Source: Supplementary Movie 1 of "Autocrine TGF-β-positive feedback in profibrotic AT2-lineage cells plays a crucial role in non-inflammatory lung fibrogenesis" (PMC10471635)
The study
The authors grow alveolar organoids from mouse alveolar type II (AT2) cells without feeder or immune cells, and culture them with lung fibroblasts to test whether damaged epithelial cells can act directly on fibroblasts. Damage is caused with bleomycin, a DNA-damaging drug.

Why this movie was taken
It is the control of a pair; the companion movie uses bleomycin-treated organoids. Here control organoids, in a drop of Matrigel at the upper left, are co-cultured with primary lung fibroblasts sorted from Acta2-DsRed mice, placed around the gel. DsRed reports activity of Acta2, the gene for alpha-smooth muscle actin, used as a marker of myofibroblasts. Single panel: transmitted light in grey with fluorescence overlaid in orange (taken to be DsRed; the colour is not stated). Live imaging every 1.5 h; the printed clock runs from 3.0 to 72.0 h of imaging. No scale bar is given.

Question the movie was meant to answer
With control organoids, do the surrounding fibroblasts turn on the Acta2 reporter over three days, and if so when, where and in how many cells?

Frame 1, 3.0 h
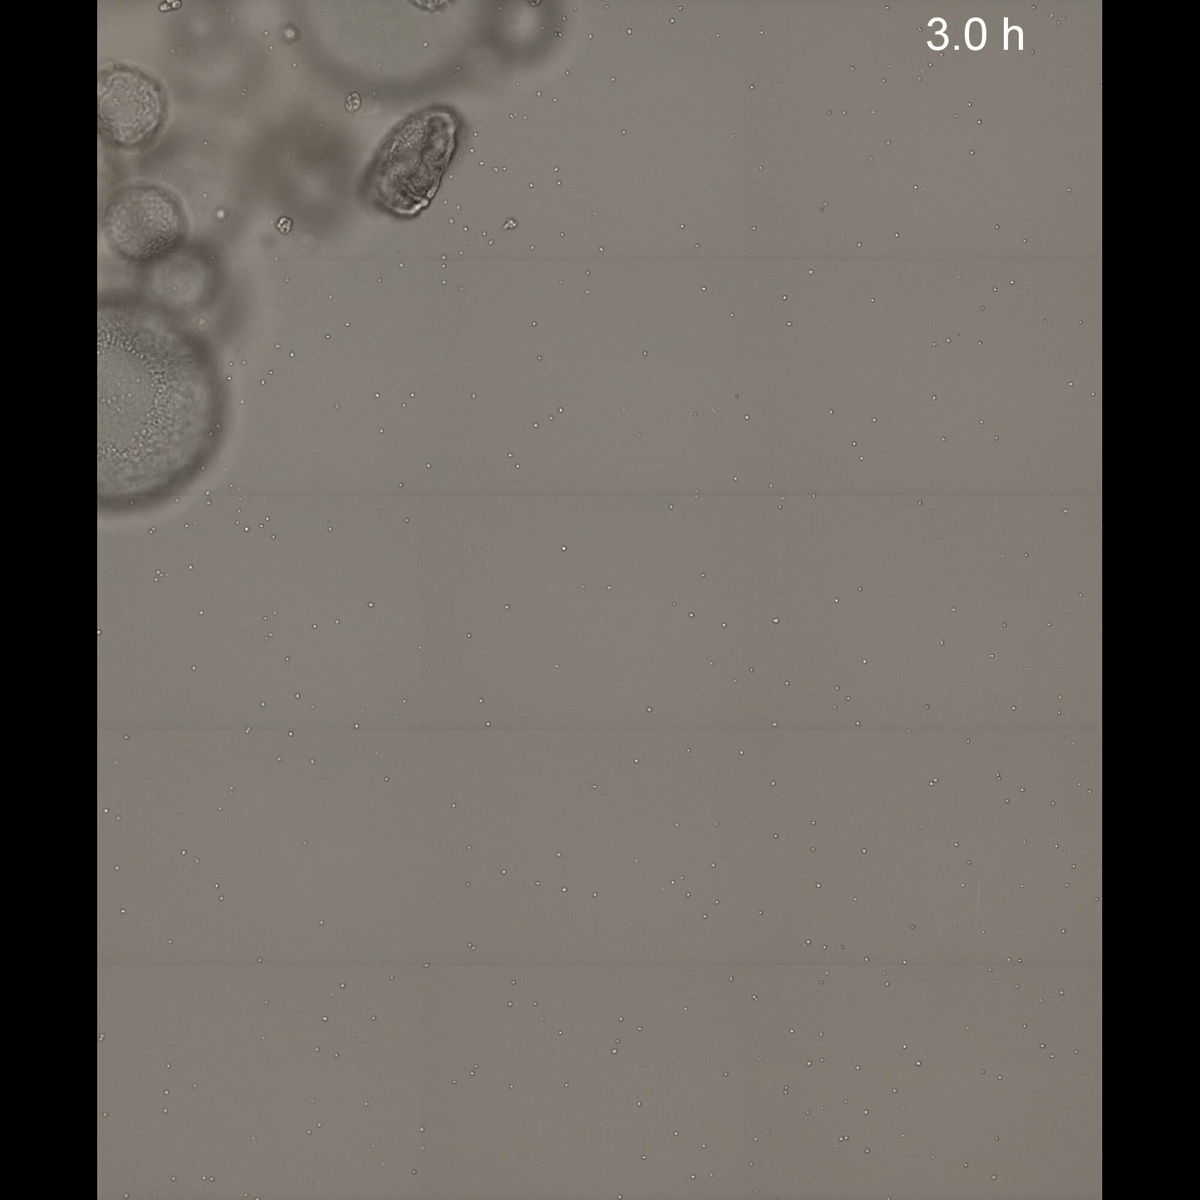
The culture puts two partners of the alveolar wall side by side: AT2 epithelium, grown as organoids in Matrigel, and primary lung fibroblasts on the surface around it. In the lung, AT2 cells make surfactant and act as progenitors for the alveolar lining, while fibroblasts supply matrix and support. After injury, signals such as TGF-β can turn fibroblasts into contractile myofibroblasts, which switch on Acta2. With no immune cells added, any influence of the organoids should reach the fibroblasts through secreted factors or direct contact. This control asks how much Acta2 activation occurs beside organoids that were not given bleomycin; stiff plastic and serum can activate fibroblasts on their own, so some background would not be surprising.

At 3 h the epithelium is already organised: several organoids are round cysts, and the large one shows a cobbled layer of cells, consistent with an epithelium around a fluid-filled lumen. One organoid at the gel's outer side is dense and folded, perhaps collapsed, so even the control is not uniform. The fibroblasts are sparse, single and still round, including those near the gel, so they have probably settled but not yet spread or built stress fibres. No DsRed is evident in them, giving a low reporter baseline, although weak expression could be missed at this magnification.

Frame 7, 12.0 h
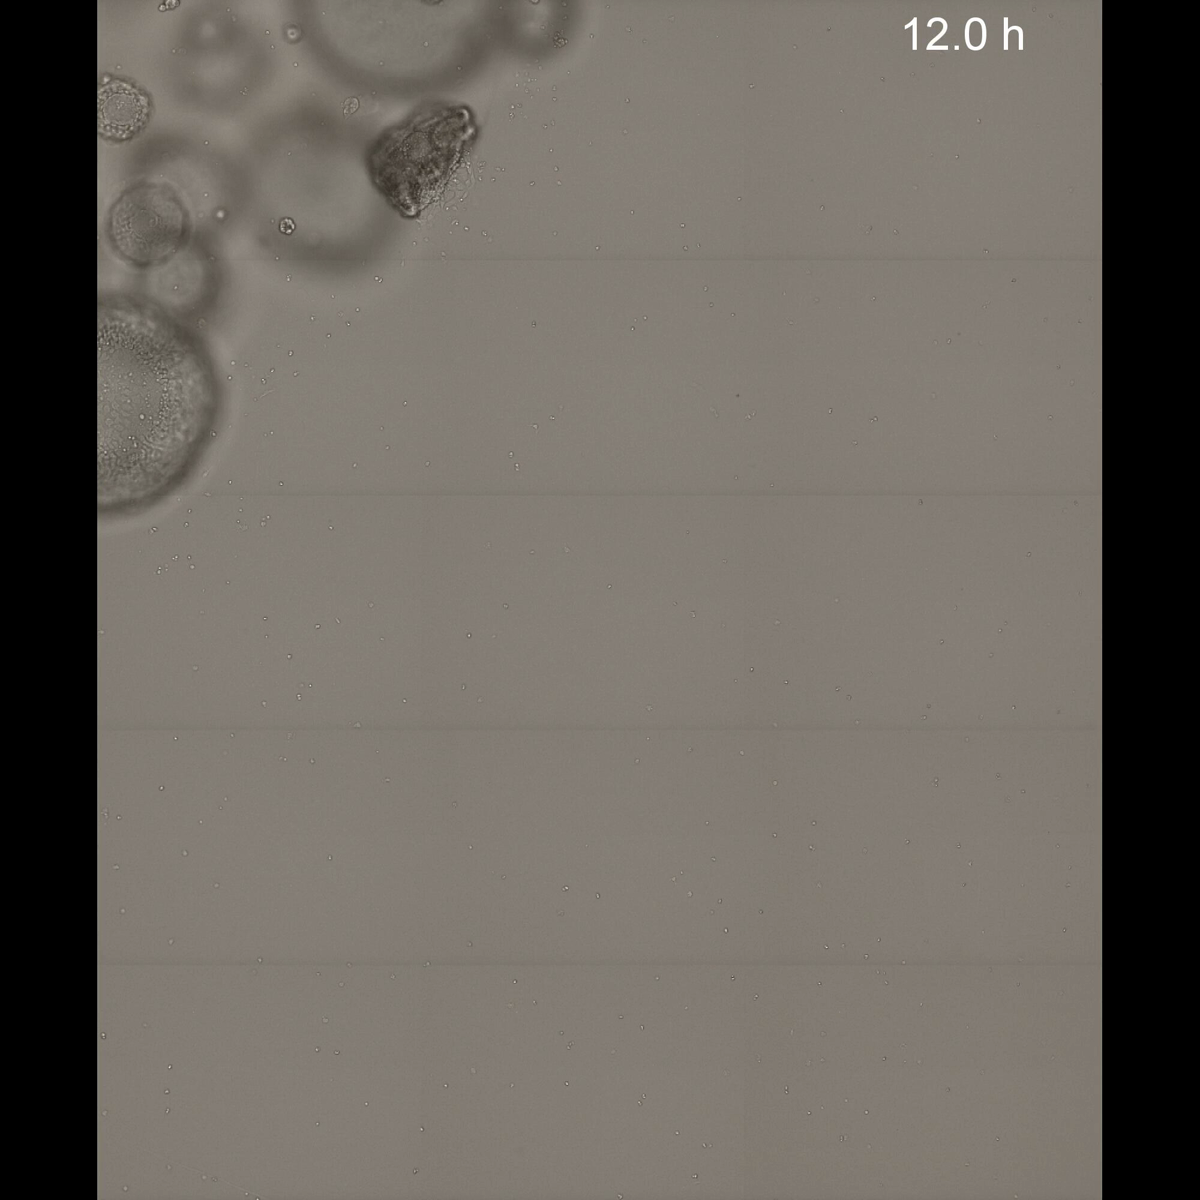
The two partners are still settling in, and the epithelium is the more visibly active one. The dense organoid at the gel's outer side broadens, and by about 9–12 h a thin, granular fringe appears on its outer flank. This is probably epithelial cells leaving the folded mass and spreading on the gel or dish, although attached fibroblasts or shed material could look similar.

The cysts change volume separately. The blurred cyst beside the dense organoid expands and clears, as if fluid is filling its lumen. The large cyst swells slightly until about 7.5 h and is smaller by 9 h, while a small one at the far side shrinks. Fluid secretion balanced against leakage through the epithelium could explain this.

Most fibroblasts lose their bright, rounded look: bright round bodies fall by roughly 70–80% between 3 and 12 h, consistent with attachment and flattening, though focus or cell loss could contribute. A few, mainly beside the large cyst, are already drawn out by 12 h. No DsRed is evident, even beside the organoids, so detectable Acta2 activation has not begun by 12 h.

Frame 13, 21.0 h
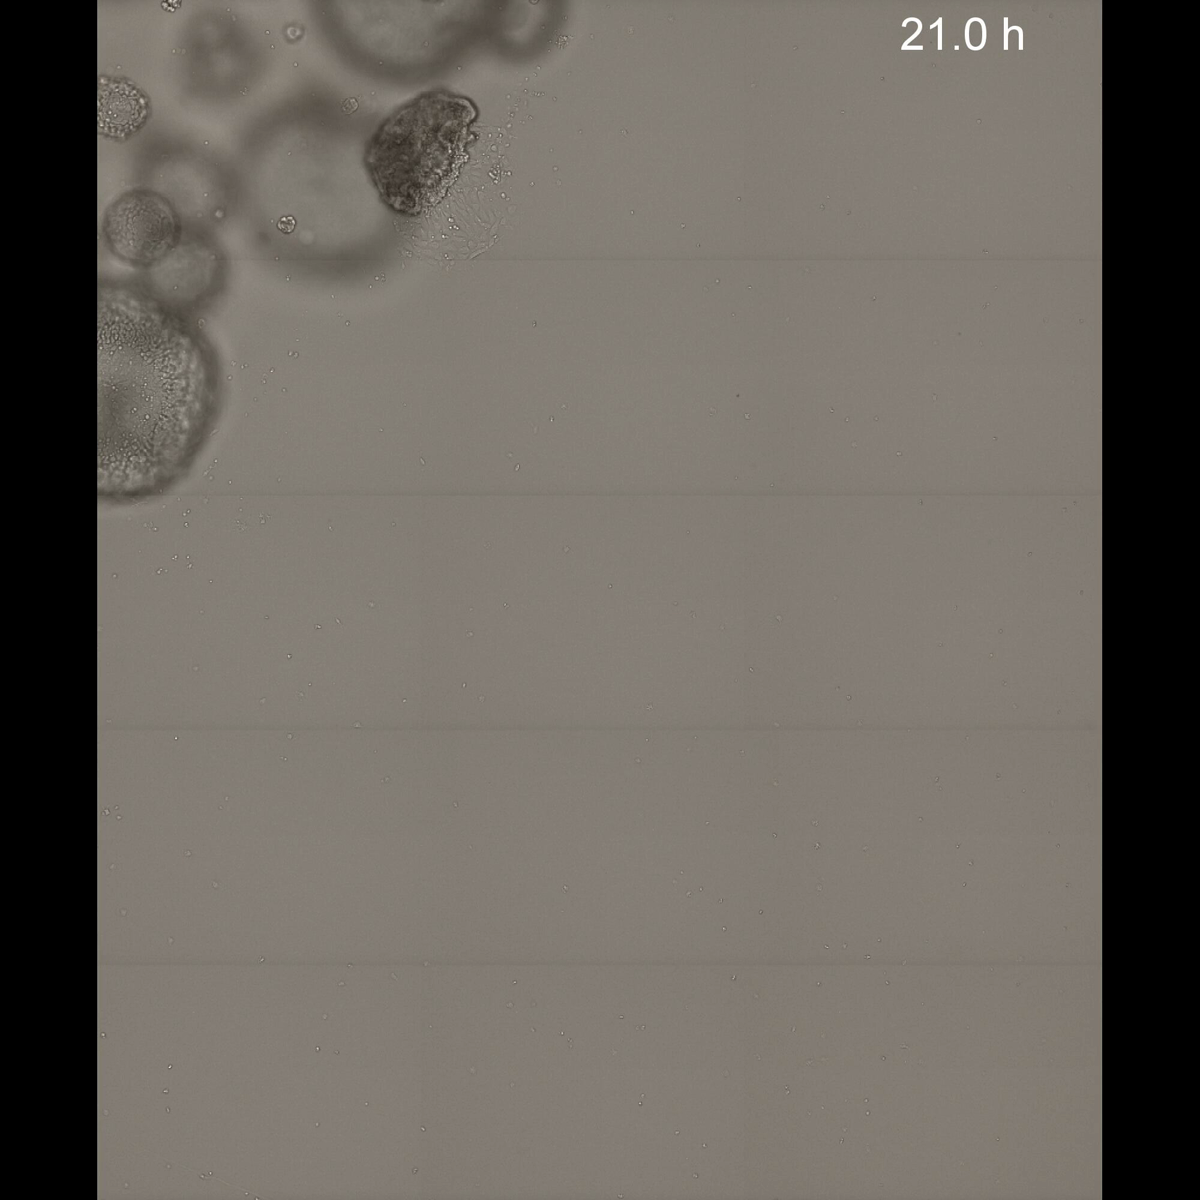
The dense organoid is now clearly releasing cells onto the surface beside it. Its granular fringe widens steadily and by 19.5-21 h is a thin apron of flattened, partly elongated cells, with bright rounded ones near its edge. Growth outward from the organoid, with no visible stream of fibroblasts arriving, strengthens the case for epithelial spreading, though without an epithelial marker fibroblasts cannot be excluded. AT2 cells on flat substrates often flatten and lose AT2 features; whether these do is unknown. The rounded cells could be dividing, detaching or dying.

The remaining organoids mostly stay as cysts. The large one keeps roughly its size, but its outline becomes scalloped, as if tension in its wall is easing or cells are bulging; the blurred cyst beside the dense organoid stops expanding and holds its size.

Fewer fibroblasts look bright and round, so flattening probably continues. At 21 h one cell at the apron's outer edge carries a trace of DsRed, barely above background, so a fibroblast touching the apron may just be starting to switch on Acta2. No other fibroblast shows it. Only the fibroblasts are described as carrying the reporter, so its absence from the rest of the apron fits epithelium and says nothing about Acta2 there.

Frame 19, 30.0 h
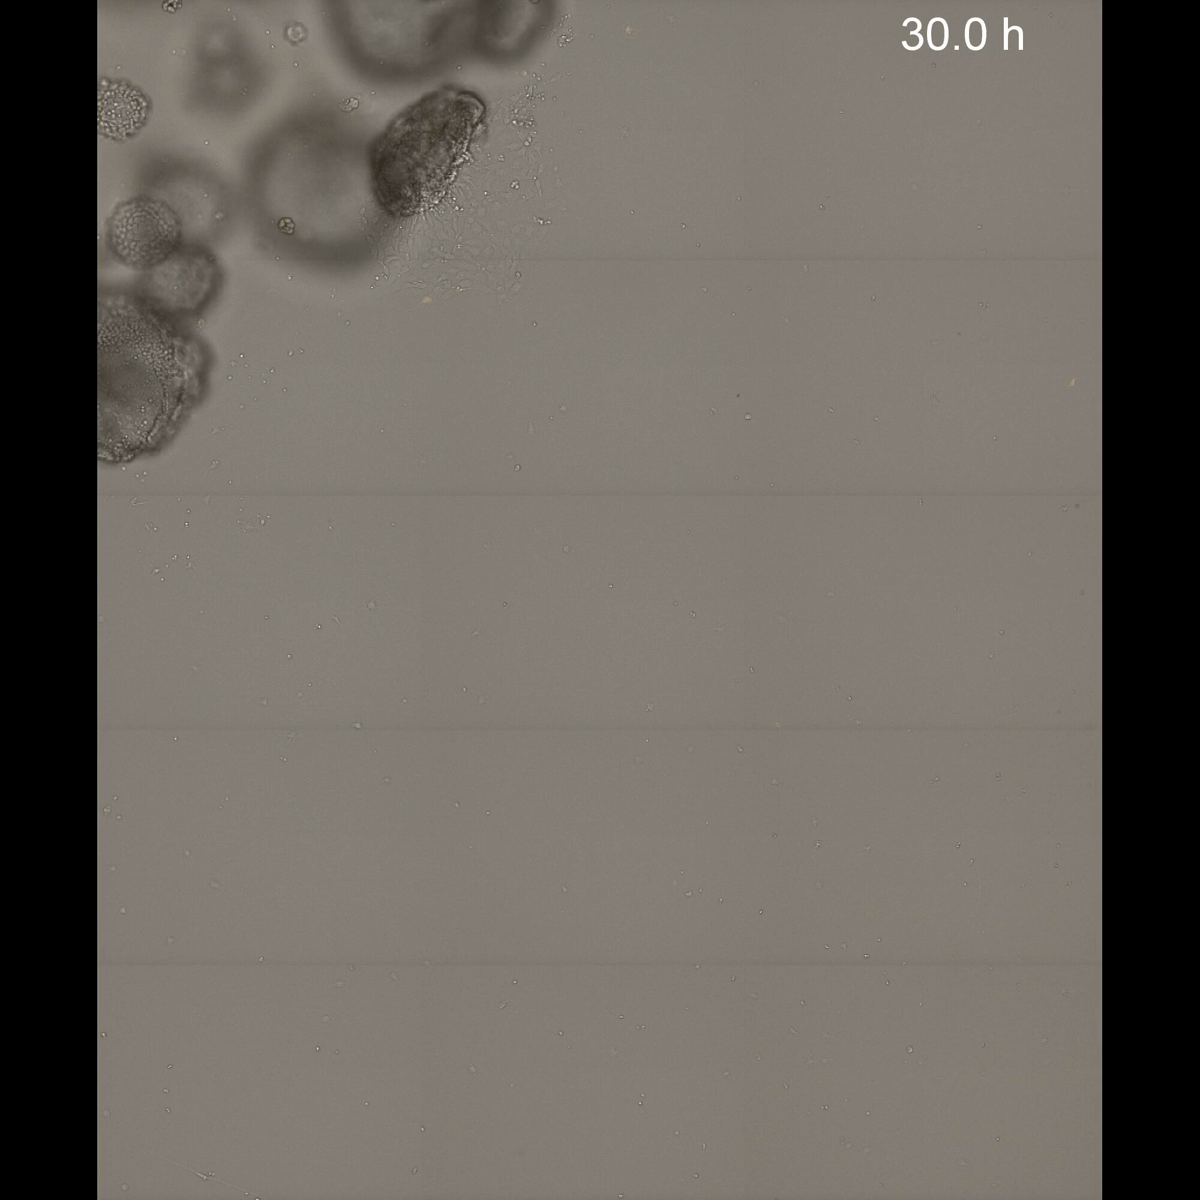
The first fibroblasts are switching on Acta2 without bleomycin. The cell at the apron's outer edge keeps only a trace of DsRed to 24 h, is clearly positive by 25.5 h and has moved just clear of the apron by 30 h. By 28.5 h a fainter one appears behind it, one lies near the upper gel edge, and one lies far away, near the opposite side of the field. DsRed takes hours to accumulate and mature, so the promoter probably turned on earlier. Positive cells at both distances fit background activation; cultured human lung fibroblasts can make αSMA even without serum (PMC6678602). With most of so few near the epithelium, a local effect stays open. Most fibroblasts remain negative.

The epithelium is losing its cyst form. The large cyst shrinks steadily and its wall buckles into folds, while the blurred cyst beside the dense organoid also shrinks and darkens. Fluid is probably leaving the lumens faster than it is secreted, through leakage or reduced transport. The apron spreads further as elongated cells fan outward. It stays mostly DsRed-negative, as expected if most of its cells are epithelium without the reporter, so the positive cell at its edge is best read as a fibroblast in contact with it.

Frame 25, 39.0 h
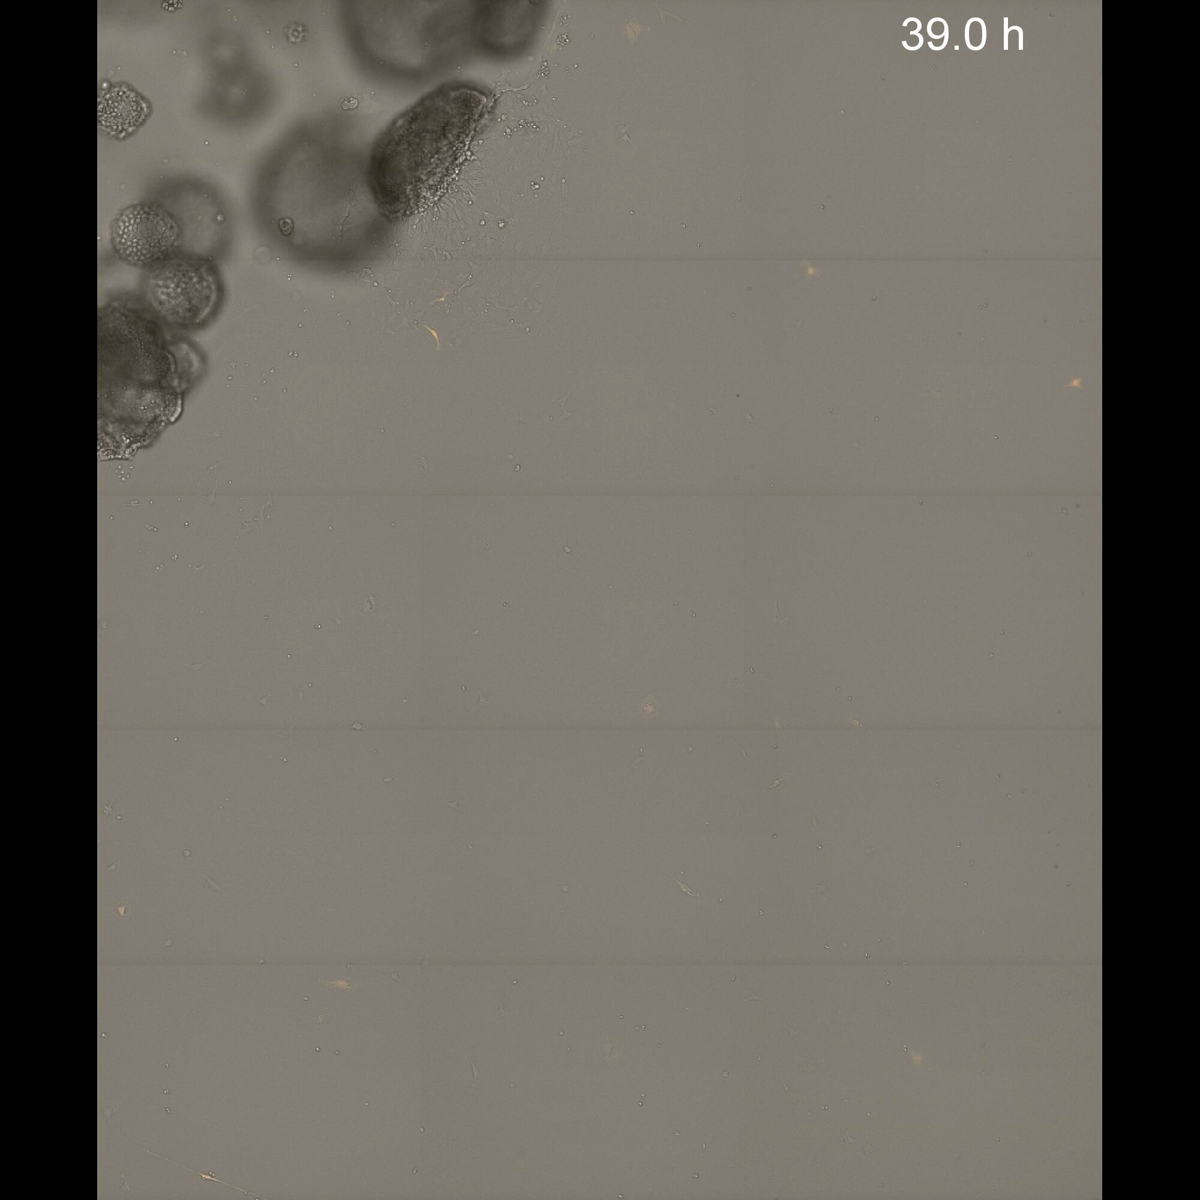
More fibroblasts are switching on Acta2, over the whole field rather than only around the organoids. From a few clear cells at 30 h, roughly a dozen are DsRed-positive by 39 h, several becoming distinct at about 34.5-36 h; only about three lie close to the gel. Their spindle or star shapes fit fibroblasts that have attached, spread and begun to pull on stiff plastic, which probably promotes Acta2 through tension and serum or autocrine TGF-β; a stiffer substrate alone raises ACTA2 in human lung fibroblasts (PMC9673045). The wide spread favours background activation, though a diffusible organoid signal cannot be ruled out without fibroblasts alone.

The positive cell at the apron's edge crawls away from it, alternating between elongated and compact shapes. The fainter one behind it brightens and stays among the apron's outermost cells.

The large cyst finishes shrinking by about 33 h and then darkens as a lobed mass of steady size, consistent with a lumen that has lost most of its fluid, while several neighbours remain cystic. Failure of one epithelium therefore brings no obvious local burst of Acta2 activity.

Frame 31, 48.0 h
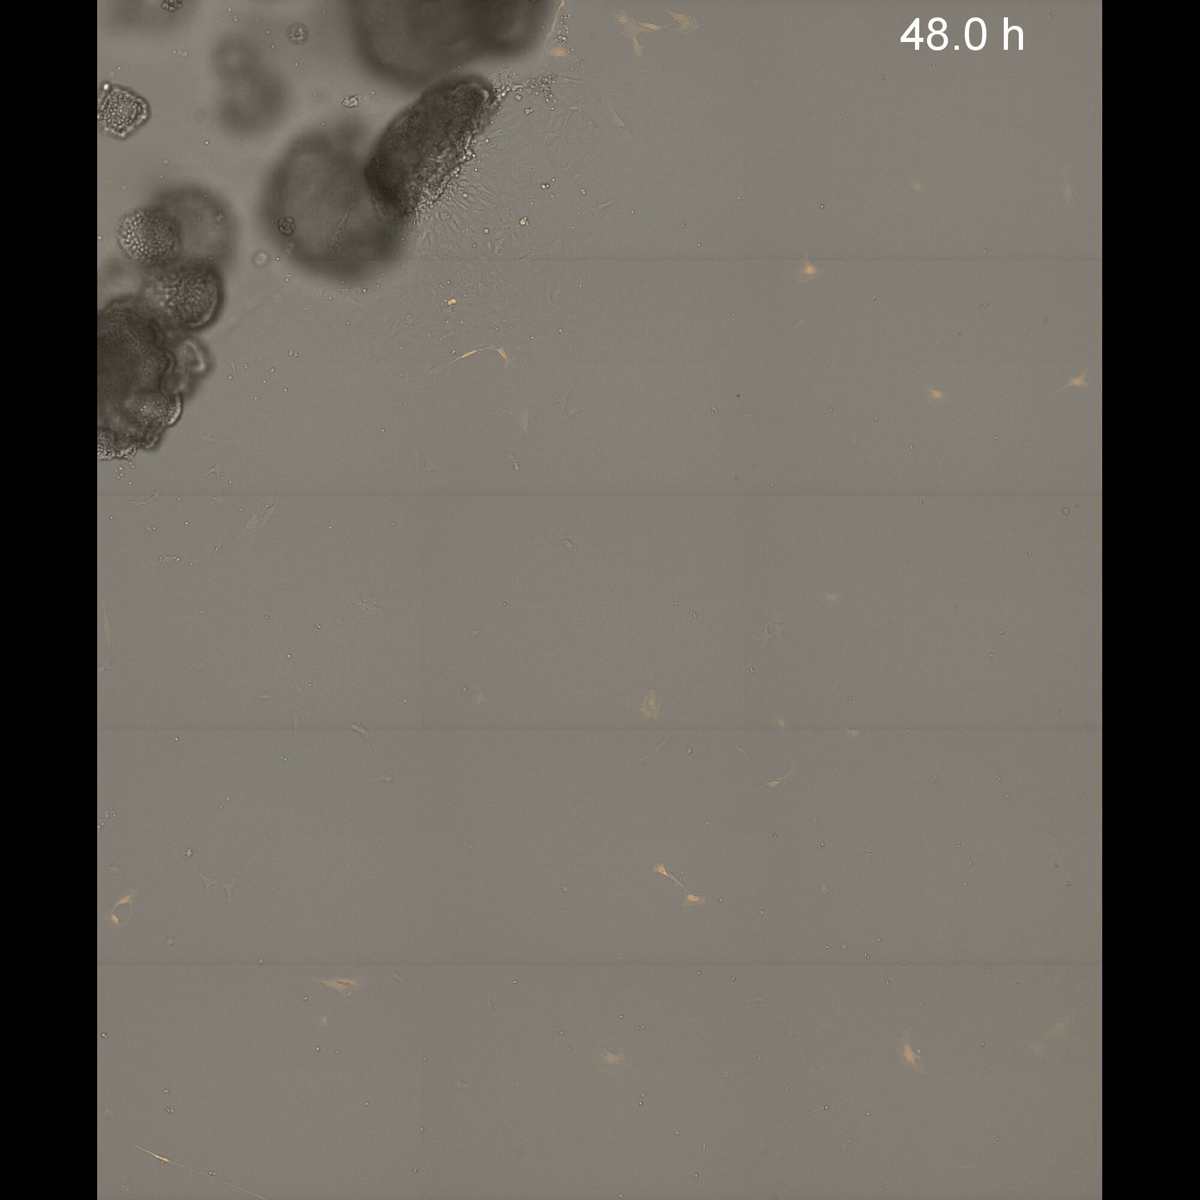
The Acta2-positive fibroblasts are increasing in two ways: new cells switch on, and some positive cells divide. The cell that left the apron rounds into a compact, bright, two-lobed body at 43.5 h and by 45 h is two bodies joined by a thin strand, still linked at 48 h. A cell far from the gel follows the same sequence, compact at 45 h and paired by 46.5 h, which fits mitosis with daughters still linked. The first cell's total DsRed hardly changes as it rounds, so the brightness reflects thickness rather than a surge in promoter activity. Daughters also inherit stable DsRed, so cell number overstates separate activation events. By 48 h the second cell at the apron has rounded up too.

Between two and three dozen cells are now positive, many spread and star-shaped. Most lie far from the organoids because most of the field does; per area, positives are about two to three times denser beside the gel, mainly in a group at its upper edge. Cells were also about twice as dense there at the start, so this need not be local activation.

The blurred cyst darkens and leans outward with little change in size, while the large one darkens as a folded mass. The apron fans out but stays largely DsRed-negative.

